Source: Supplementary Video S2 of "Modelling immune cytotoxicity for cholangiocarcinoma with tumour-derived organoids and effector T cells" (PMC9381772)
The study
The authors culture organoids from patients' cholangiocarcinoma (bile duct cancer) with or without human immune cells and measure organoid cell death by flow cytometry, release of a cytokeratin 19 fragment, and time-lapse imaging.

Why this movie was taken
It appears to be the organoid-only condition (line CCA2, no T cells added), to be compared with a co-culture movie and a T cell-only movie; this is inferred from the text order and the absence of red signal in the frames supplied. Small organoid fragments were plated in medium with 10% basement membrane extract. Blue is Hoechst 33342 (organoid label, DNA dye); green is a caspase 3/7 probe (apoptosis reporter). Red, if present, would be CellTrace Far Red-labelled T cells. The grey background appears to be transmitted light. Single panel, 10x confocal, imaged every 6 h for 180 h. No clock or scale bar is visible.

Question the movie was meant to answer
How do the organoids look over the week without T cells, and how much caspase 3/7 signal appears in them, when and where?

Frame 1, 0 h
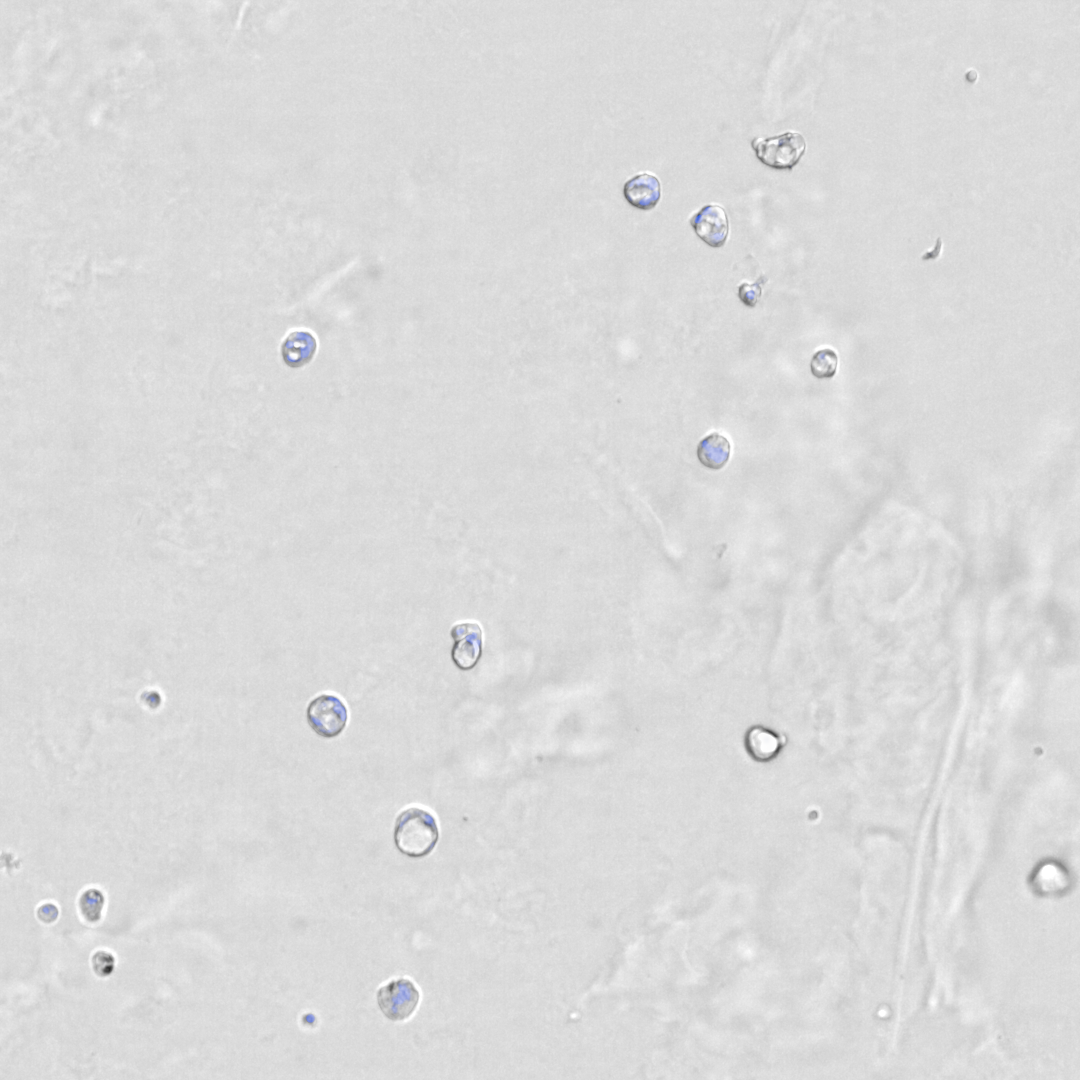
These are bile duct cancer cells growing as tumour-derived organoids, seeded as small fragments in dilute basement membrane extract. Cholangiocytes are polarised epithelial cells: in matrix they typically seal together with the apical side inward, and ion and water transport inflates a lumen, while matrix contact and growth factors support survival and division. The faint, uneven texture between the fragments is probably this extract.

Hoechst marks the DNA of the organoid cells. The caspase 3/7 probe should signal only where executioner caspases are active, so over the week it reports the tumour cells' own apoptosis. With no T cells apparently added, that is the baseline against which immune killing will be judged.

At the start the fragments are sparse, mostly rounded and separate. Several carry Hoechst in patches or rim crescents around a clear centre, as expected if a thin epithelium already encloses a small lumen, although large vacuoles could look similar. Others are compact, and the smallest may be single cells or remnants from dissociation. A few irregular or highly refractile bodies show little Hoechst, so they may be damaged, poorly stained or out of focus. No caspase 3/7 signal is visible, so any damage from plating has not produced detectable executioner caspase activity yet.

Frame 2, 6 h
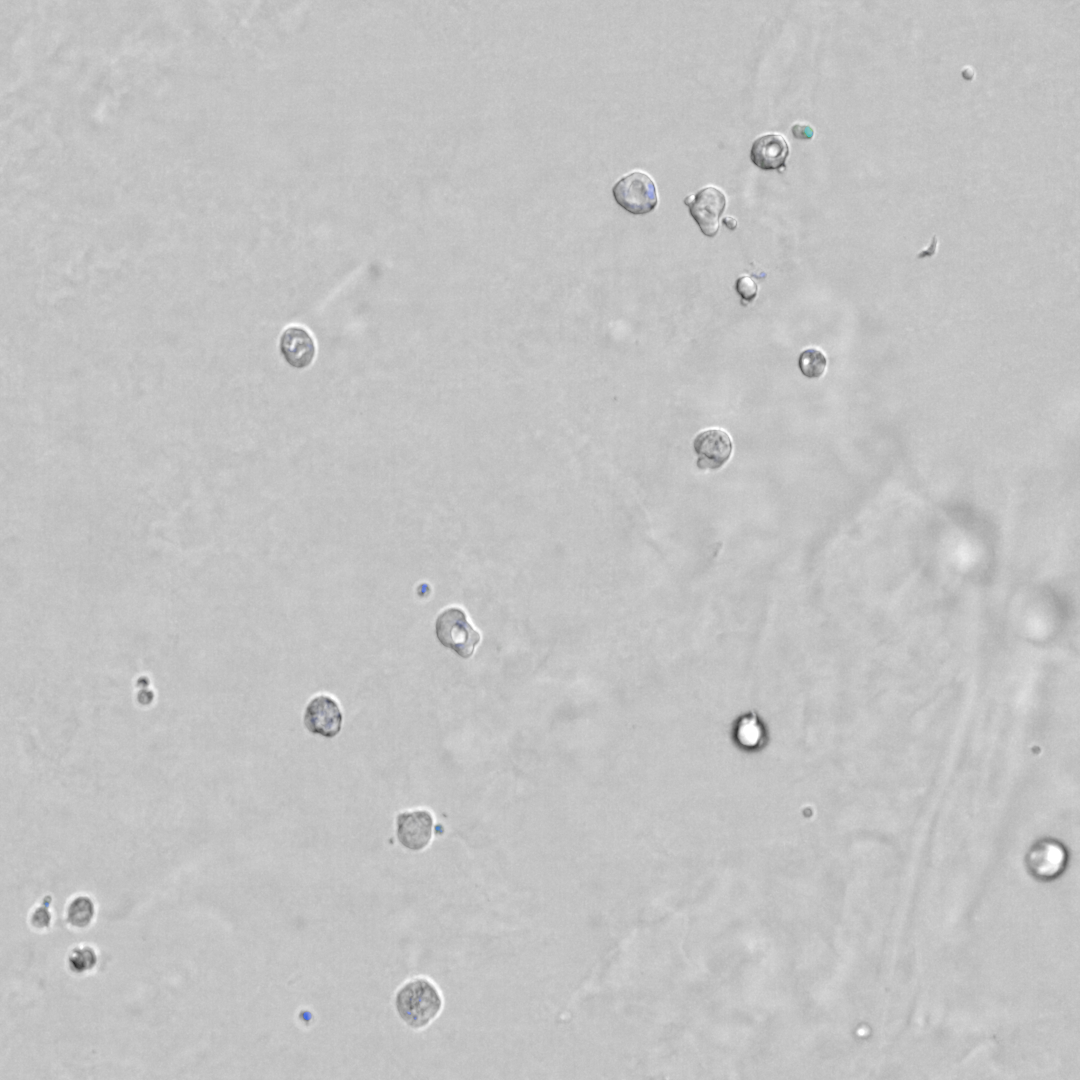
The organoid cells are actively remodelling after plating, and the first caspase 3/7 signal appears in a small body beside the uppermost fragment. Its overlap with Hoechst suggests a dying cell or apoptotic remnant that still holds DNA. A second small body, beside a larger fragment lower down, may also be faintly positive. The larger fragments show no clear signal, so early apoptosis looks confined to small cells or shed pieces, probably reflecting dissociation stress or lost matrix contact (anoikis).

Several fragments bulge or change outline, consistent with actomyosin-driven reshaping; the irregular uppermost one has rounded up. One of the apparent lumens from the first frame is now a granular, squarer body, so that clear centre was transient or a vacuole, unless focus has shifted.

Hoechst has faded in most larger fragments while persisting in a few small bodies. Live cells may be exporting the dye through ABC transporters, though bleaching or focus could contribute; the fading alone does not indicate cell loss.

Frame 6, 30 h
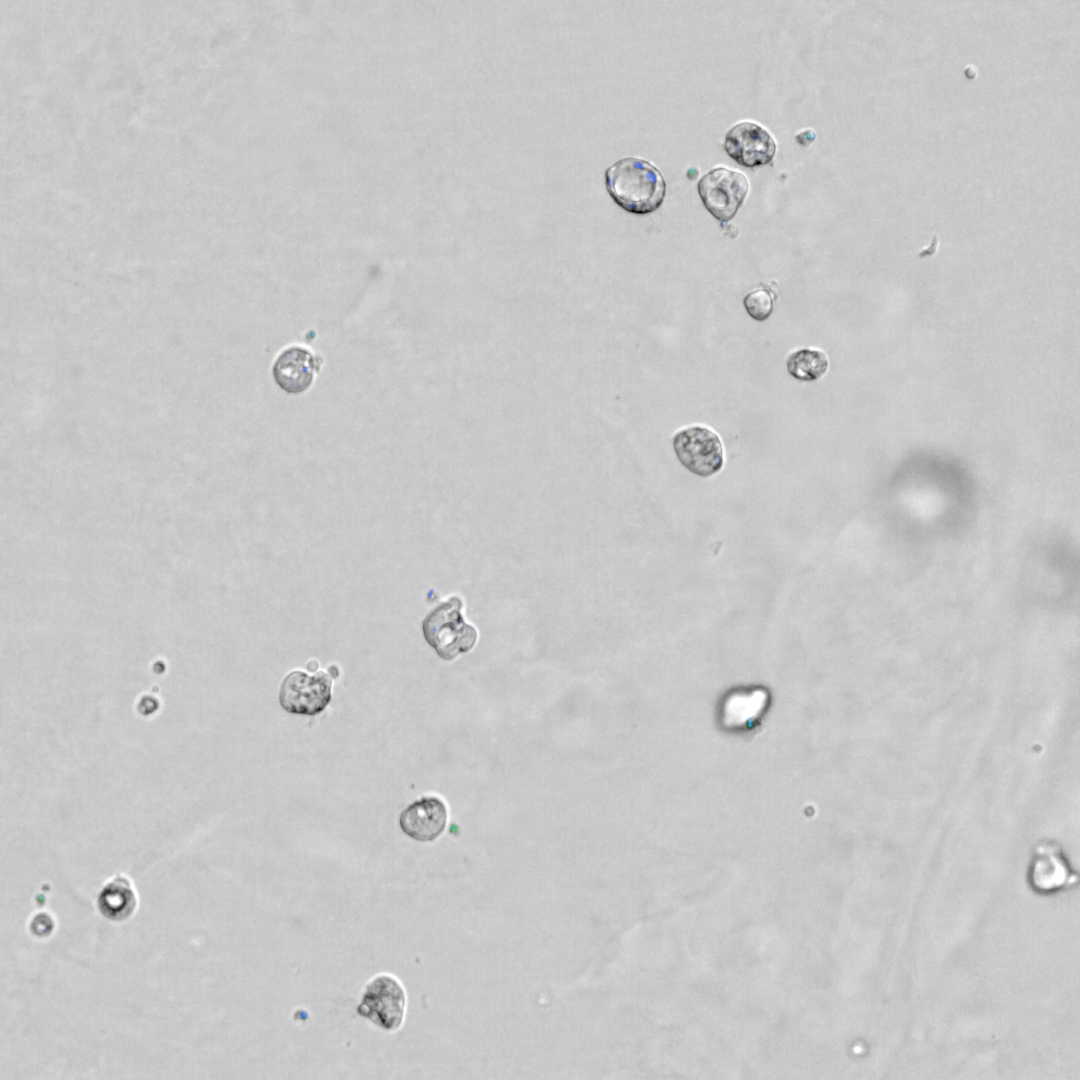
The organoid cells are mostly surviving and growing, while apoptosis stays in small bodies at their edges. Several organoids have enlarged, through cell division, swelling or both. The one with the clearest centre has about doubled its outline area since plating, growing throughout and fastest after 24 h (about a quarter in 6 h), and its Hoechst patches now line the rim, strengthening the case for epithelium around a fluid-filled lumen.

Two neighbouring fragments drew together by 18 h and appear as one body from 24 h, with about 1.6 times the outline area of one fragment, as joining two equal spheres would give; they probably fused through cell-cell adhesion.

Beside the leftmost organoid, small bodies appear by 18 h; one carries Hoechst first and is caspase 3/7-positive by 24 h, suggesting that the epithelium sheds dying cells or fragments while the organoid persists. Another organoid pushes out two round bodies at 24–30 h that carry no detectable probe signal, so shed bodies are not all apoptotic when they leave.

One refractile body gains a small caspase-positive spot at its edge at 24 h, then elongates, so it is probably living tissue with local death or an attached remnant. Hoechst's return in some organoids suggests focus contributed to its earlier fading.

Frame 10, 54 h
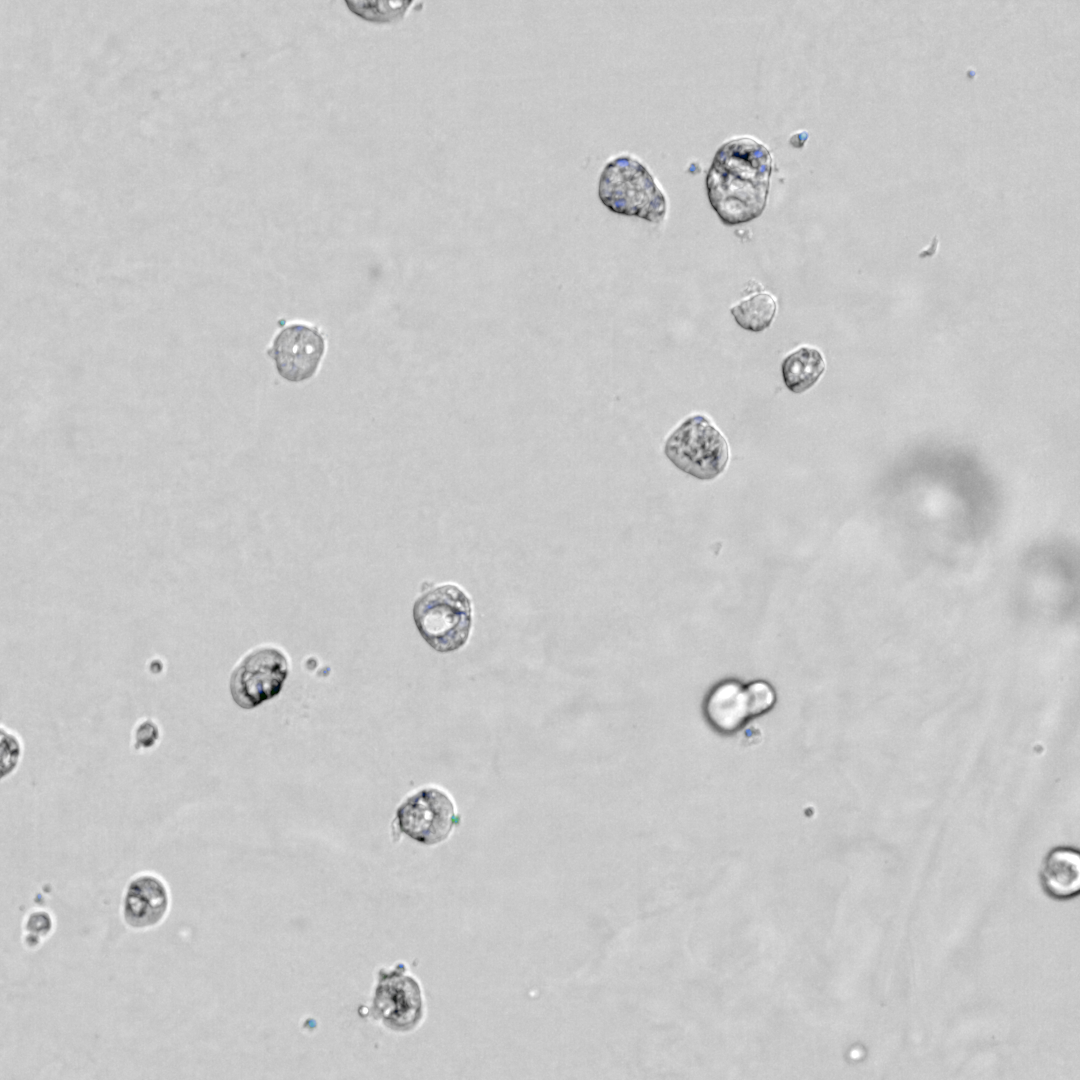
The organoids are building larger epithelia by fusion, rounding and lumen remodelling, with little apoptosis. The upper neighbours touch by 36–42 h, still have a waist at 48 h and share one smooth outline by 54 h, probably through cadherin adhesion and cortical tension. The central organoid had held a clear cavity in most earlier frames; by 42 h its surrounding lobes smooth into one rounded wall, so the epithelium appears to have closed around an existing lumen.

The organoid with the clearest lumen is dense at 42 h, clear-centred at 48 h, then dense again at 54 h. Its outline area drops by about a tenth in each dense frame and grows by about 40% in between, so its epithelium probably leaked fluid and resealed rather than merely leaving focus. Cholangiocarcinoma and pancreatic organoids are known to oscillate in size as their lumens fill and suddenly collapse (PMC7903752). Caspase 3/7 stays undetectable in its wall.

A shed body beside one organoid turns caspase-positive only at 42 h, having left it unlabelled, and keeps mostly Hoechst by 48 h. Another remnant dims similarly while one stays positive, so single frames can undercount deaths. The refractile body's former positive spot now sits outside it, so it was probably a shed remnant.

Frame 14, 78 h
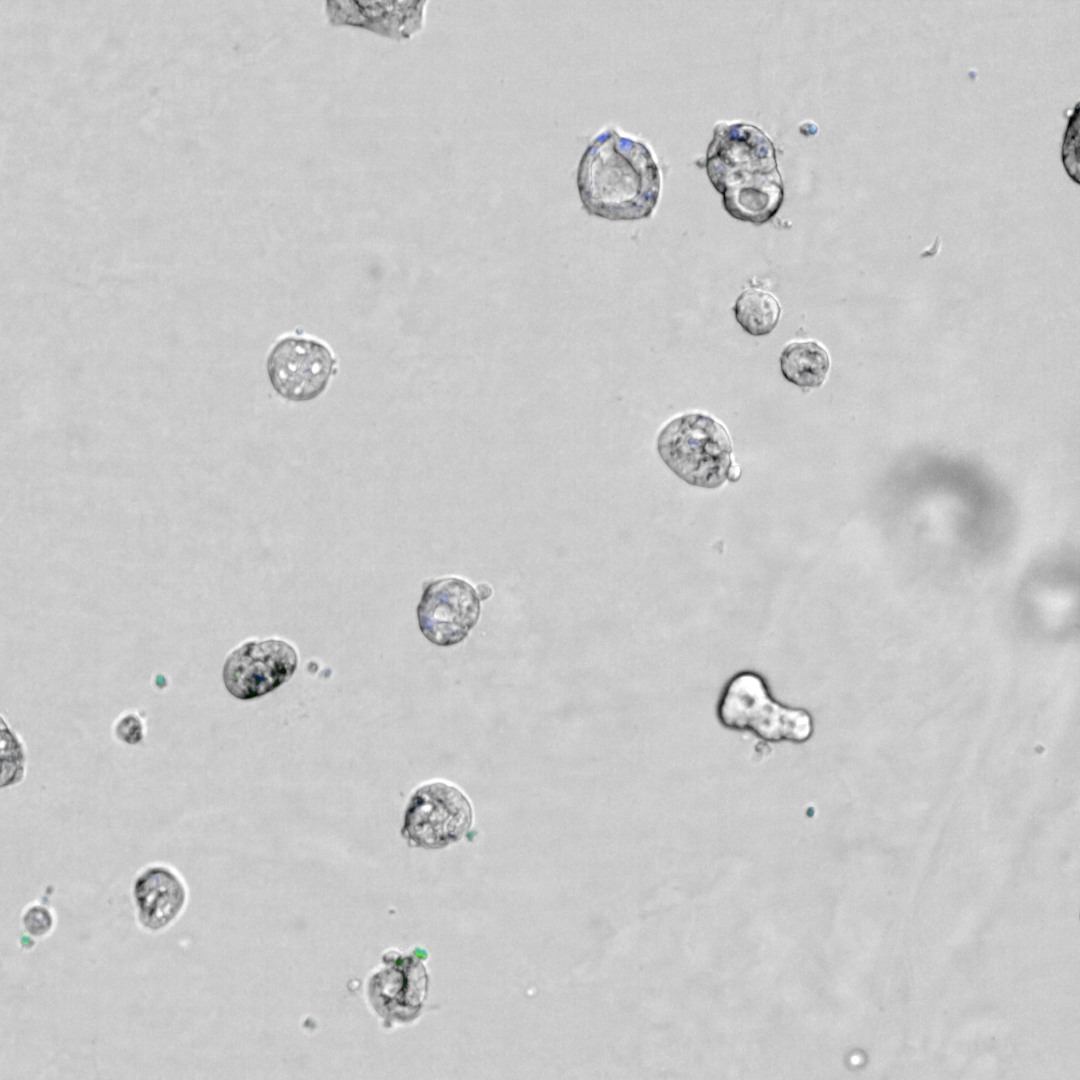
The organoid epithelia keep growing and pumping fluid. The organoid that had turned dense reopens a broad lumen by 60 h, with Hoechst-marked nuclei in its wall, as its outline area recovers by about a sixth, and it expands strongly to 72 h. That favours a leak that resealed. By 78 h its wall folds inward at one end although the outline still grows slightly, so infolding or crowding of wall cells fits better than fluid loss.

The fused pair now has a sharply walled cavity in one lobe and a slight waist by 78 h, so fusion has not merged their interiors. The leftmost large organoid grows while its clear pockets multiply, probably separate microlumens or vacuoles. The central organoid's cavity narrows.

Caspase 3/7 appears in several isolated small bodies and persists at the lowest organoid's ragged edge from 60 h. On a small organoid nearby, a body attached and unlabelled since 42 h turns positive only at 66 h, a day after it formed. A faint spot lies inside the organoid that shed two bodies earlier (66–78 h), the first hint of death within an epithelium. The fused organoid's edge is positive mainly at 72 h, where a shed body meets it. Death therefore remains local, while most large organoids survive.

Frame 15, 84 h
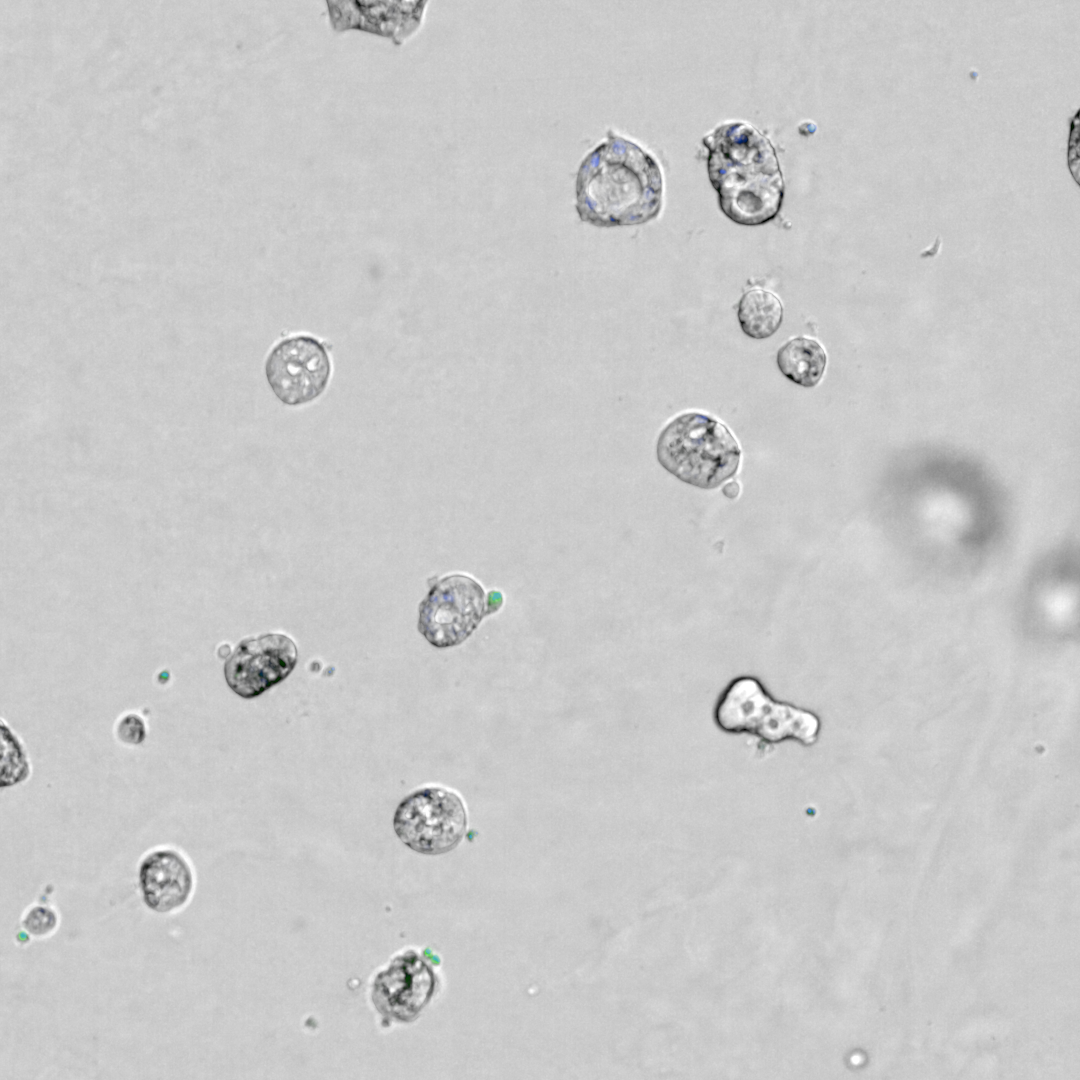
The organoids are pushing out small bodies, and at least one activates executioner caspases only after bulging from the epithelium. The round body budding from the central organoid was unlabelled at 78 h and is now clearly caspase 3/7-positive, while the organoid beside it shows no clear signal. This order suits extrusion of a living or barely committed cell that then dies from lost attachment (anoikis), as described for live cells extruded from crowded epithelia (PMC4337653), although early caspase activity could have been below detection. A similar body on the neighbouring larger organoid is still negative, and a new one appears beside the dense organoid, so extrusion and death are not tightly synchronised.

The large cyst's inward fold has gone, leaving a rounder, smaller cavity inside a thicker-looking wall. Its outline grew by about 6% at the same time, so the wall probably thickened inward, by cell division or relaxation of the stretched epithelium, rather than the whole cyst losing fluid and deflating. The fused pair's waist is smoothing while its lower cavity persists, so cortical tension is probably still merging the lobes. The lowest organoid's ragged edge is smoother, but caspase-positive bodies remain attached.

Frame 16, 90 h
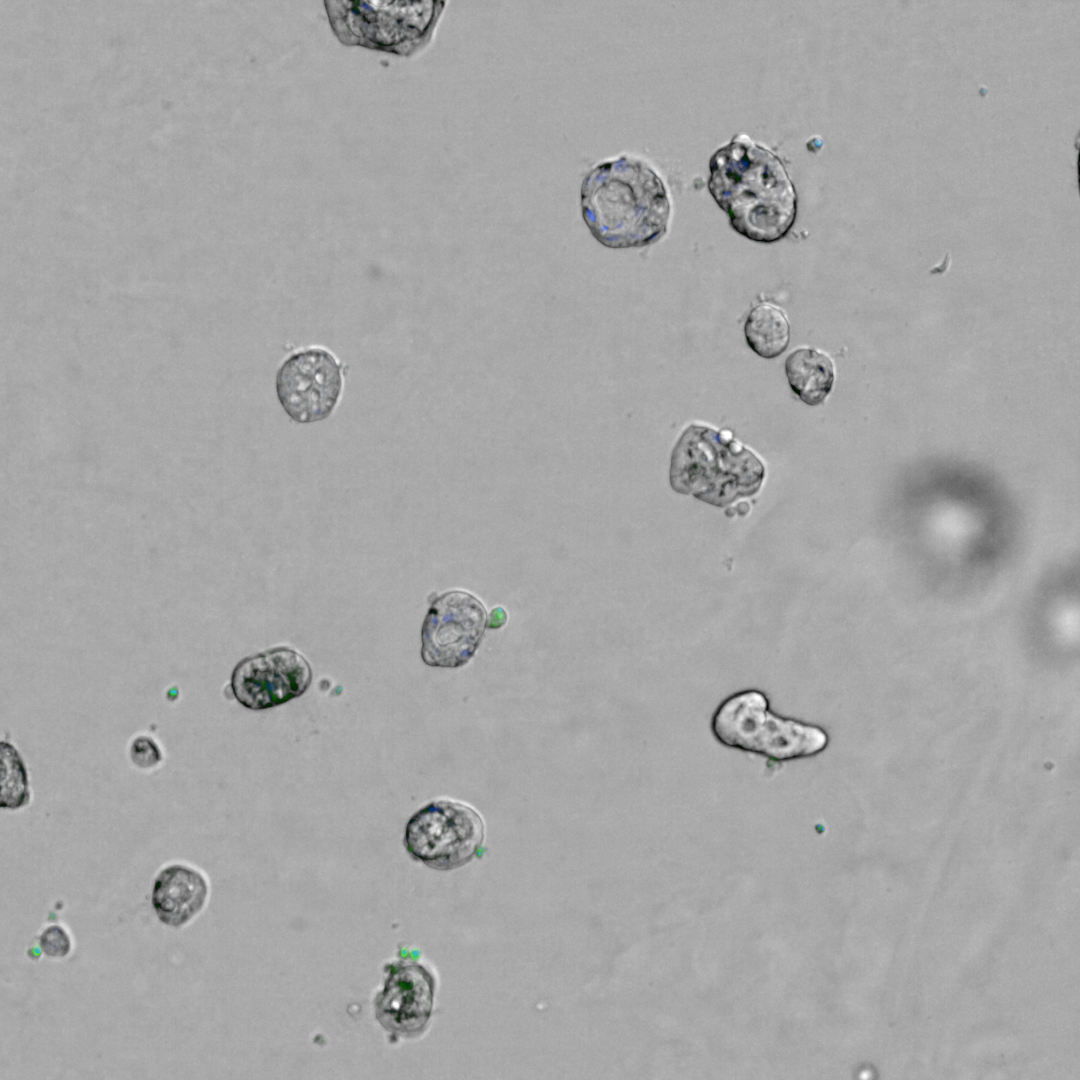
The larger organoid below the small pair is rapidly reshaping its epithelium: its smooth oval becomes broad and lobed, with deep grooves and clefts inside, while its outline area grows by about a sixth in 6 h. Uneven actomyosin tension or partial collapse of small lumens could do this, with growth contributing. Two refractile bodies now sit on its upper edge, and the single extruded body below has become two, by fragmentation or further shedding. These bodies remain caspase 3/7-negative, so extrusion again is not matched by immediate apoptosis.

Caspase signal seems to jump in several organoids and old remnants, but the transmitted background darkened in this same frame, letting weak probe signal show through, so this is not a wave of death. The shed body beside the dense organoid that now looks positive again is the one already positive at 42 h, not a new activation; its neighbour, shed at the same time, is still negative after about 60 h. Faint probe signal within the dense organoids has the same explanation and cannot yet be read as death inside their epithelium.

The fused pair is broader, with less waist, as its lobes continue merging. The refractile body bends and smooths, still behaving like living tissue.

